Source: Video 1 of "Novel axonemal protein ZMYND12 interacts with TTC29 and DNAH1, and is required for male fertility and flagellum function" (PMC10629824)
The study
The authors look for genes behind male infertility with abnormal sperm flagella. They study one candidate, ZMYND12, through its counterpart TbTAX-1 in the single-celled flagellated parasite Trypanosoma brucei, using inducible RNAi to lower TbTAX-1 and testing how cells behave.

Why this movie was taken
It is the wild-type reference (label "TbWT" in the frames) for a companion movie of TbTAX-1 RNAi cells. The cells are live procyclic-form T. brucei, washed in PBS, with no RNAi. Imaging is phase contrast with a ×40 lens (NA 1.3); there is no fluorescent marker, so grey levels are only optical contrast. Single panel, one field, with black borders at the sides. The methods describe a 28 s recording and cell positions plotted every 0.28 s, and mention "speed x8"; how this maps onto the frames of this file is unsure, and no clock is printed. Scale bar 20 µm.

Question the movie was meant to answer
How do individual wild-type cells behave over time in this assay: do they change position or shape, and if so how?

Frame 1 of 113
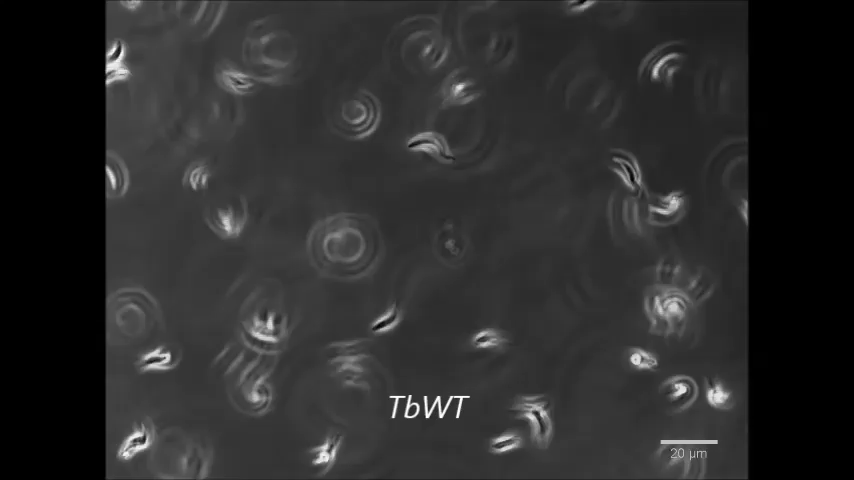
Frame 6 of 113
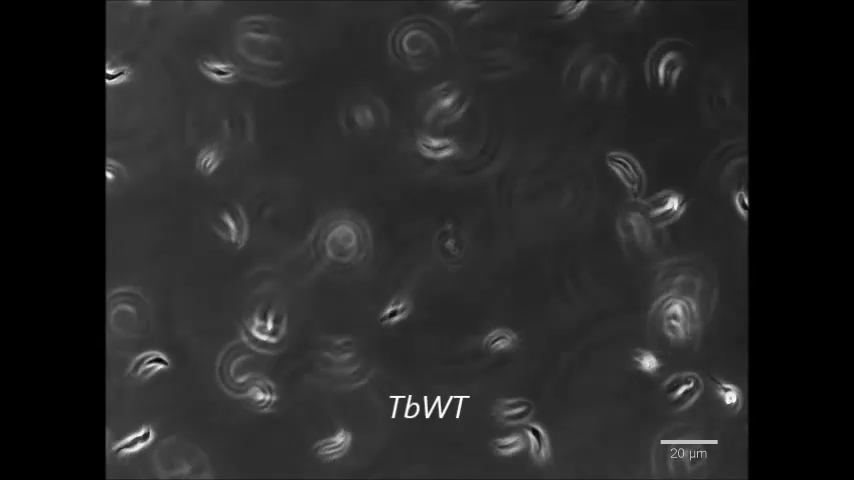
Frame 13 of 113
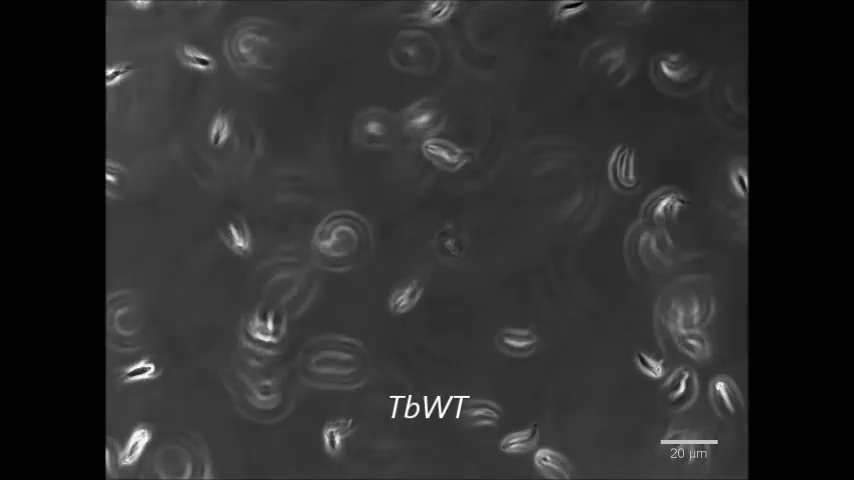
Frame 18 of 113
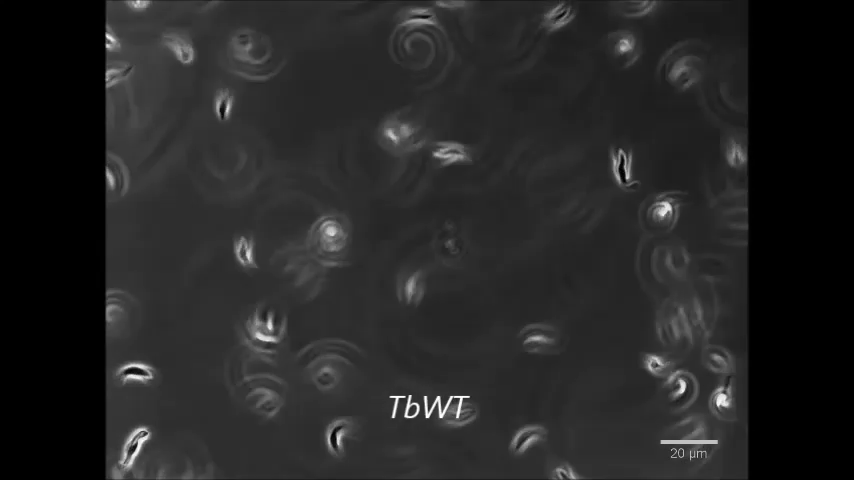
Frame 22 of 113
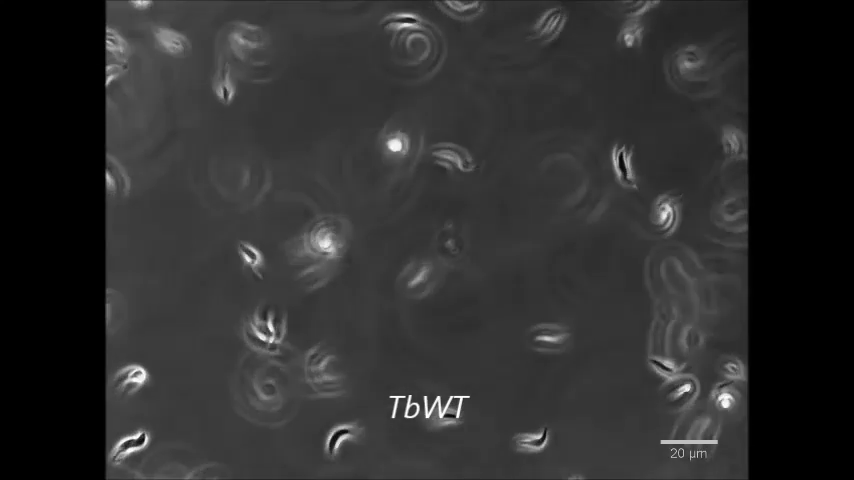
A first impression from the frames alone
Two cells stop in a curled posture and resume almost the same heading: pauses without reorientation. Seen: the pale cell runs about 32 µm, stays within about 4 µm for roughly 26 frames as a horseshoe that opens and closes, then runs on at a heading I estimate by eye as within about 10-20 degrees of the old one. The second cell hooks, stalls for about 6 frames and then continues along its earlier line. It seems to stall again in the last 5 frames. Established: base-to-tip or distal reversed beating is associated with tumbling and is usually credited with reorienting the cell. Inference: these stops act more like idling than like tumbles that randomise direction, so something keeps or restores the heading through many beats. Candidates are a gripped posterior end, a stalled proximal flagellum, confinement near the glass, or forward and reversed beats that cancel. Two cells are too few to set a rule.

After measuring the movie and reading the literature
Swimming trypanosome stops, bends, then resumes its course
In the normal-cell movie, one swimming trypanosome stopped for about a quarter of the recording, bent repeatedly on the spot, and then swam on in almost the same direction, whereas the second reported cell only slowed briefly and another cell did turn back.

What could not be tested comes first. The direction of the flagellar wave, contact with the glass and the cause of the stop cannot be read from this file, and I did not retrack the cells without the straight-line bias of my tracker.

A procyclic trypanosome normally swims with its flagellar tip leading. When it stops, published work usually describes a tumble: the cell bends, the beat reverses, and it leaves on a new course. The first reader saw two wild-type cells stop, curl up and resume almost the same course.

This holds clearly for one of the two. The pale cell right of the label swims 33.7 µm, then for frames 32-57 stays within 2.9 µm of one point while bending into a horseshoe, opening and bending again. It then swims 48.9 µm more, its course changed by about 9-12°. The track is continuous and isolated, and the field does not drift. For frames 36-41 it holds one arch while other cells keep changing, but the shape changes again at 45-50. If the file spans the 28 s given in Methods, the stop lasts about 6.5 s; this is inferred.

The second cell hooks and makes almost no headway for about 6 frames, but its slowest stretch lies at the 6th percentile of ordinary swimming. Its suggested later stall runs into the end of the movie.

I measured pauses that had a run on both sides. Six of seven, in four of five cells, end within 20° of the earlier heading; the seventh turns by 167°. Three come from one cell. At looser speed thresholds the share within 20° falls to 5 of 9 and 4 of 9, with turns of 54-59° appearing. This is suggestive only. In the RNAi movie one slow swimmer also pauses and keeps course, but most cells there never travel.

The simplest account is an ordinary interruption of swimming with no net turn. The posture fits the published procyclic tumble, with the flagellum locked in a curve; that match is inferred. Passive rotation is estimated at 13-22° in this time, so no heading-restoring device is needed. A gripped tail end, or a random tumble that came out small, remains possible.

The source paper does not discuss pauses in the passages found, but Figure 3E very probably plots this same cell. Stop-and-go swimming is well known; the nearest contrary case is a bloodstream cell whose short pauses come with a change of direction. What is left is one clear example within known behaviour.

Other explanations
(1) A true tumble with random reorientation that came out small by chance, about 15%. For: a single cell has a 7% chance of falling within 12° and A was picked because it looked striking; track 30 reverses; only 4 of 9 pauses are within 20° at the loosest threshold. Against: 6 of 7 pauses, in 4 of 5 cells, within 20° at the 0.3 threshold.
(2) Posterior end gripped by glass, debris or a neighbour, about 15%. For: the tail end stays near one place. Against: no debris or neighbour is visible there, and the pale contrast suggests another focal height than the dark cells. Not excluded.
(3) Alternating forward and reversed beats that cancel, about 5%. For: alternation is published for unconfined bloodstream cells. Against: there it is said to change direction; not resolvable at this frame rate.
(4) Identity swap: excluded for A by an isolated continuous track. Whole-field motion: excluded by zero drift.

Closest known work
NEAREST: PMC3116898 (opened, passages): wild-type 'intermediate walkers' swim, occasionally stop, tumble and reorient, then swim again; tumblers are more bent. Same: stop in a bent shape, then resume. Differs: it states reorientation; the passages I read give no heading change per pause.
PMC3499580 (opened, passages): bloodstream cell with 'short pauses that are accompanied by a change of direction' (Video S12); the closest opposite case.
PMC6737910 (opened, passages): procyclic tumbling with the proximal flagellum locked in a curve and the distal part reversed, said to give rapid reorientation. Same: held bend. Differs: 200 Hz; no resumed run described in what I read.
PMC3358310 (opened, passages): swim/tumble/switch model including procyclic cells; its angle is between consecutive vectors (55° threshold), not across a pause.
PMC5570225 (opened, passages): a confined procyclic cell is repeatedly halted and reverses its beat to take a new path.
LEFT AS NEW: one clear example of a long stop with little net turn, and a small, biased set of heading changes across pauses. I found no such distribution in 6 searches, limited to open papers and titles/abstracts.

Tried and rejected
Treating Cell B as a second full pause: rejected; a short stall within ordinary speed fluctuation.
The possible third stall (108-113): not testable; the movie ends.
'Pauses never reorient': rejected by track 30, and by -54° and -59° at the loosest threshold.
Held shape as proof of a stopped flagellum: rejected; aliasing, interruption at 45-50, and a similar hold in track 27.
RNAi movie as absence control: rejected; most cells there hold position and shape (frame-to-frame correlation median 0.92 against 0.74).
Pauses with no real run on one side: left out of the heading count, values reported above.
Clock: 0.25-0.28 s per frame is inferred from the Methods, not printed.
Not run: retracking without velocity prediction; measured body-axis angle during the stop.

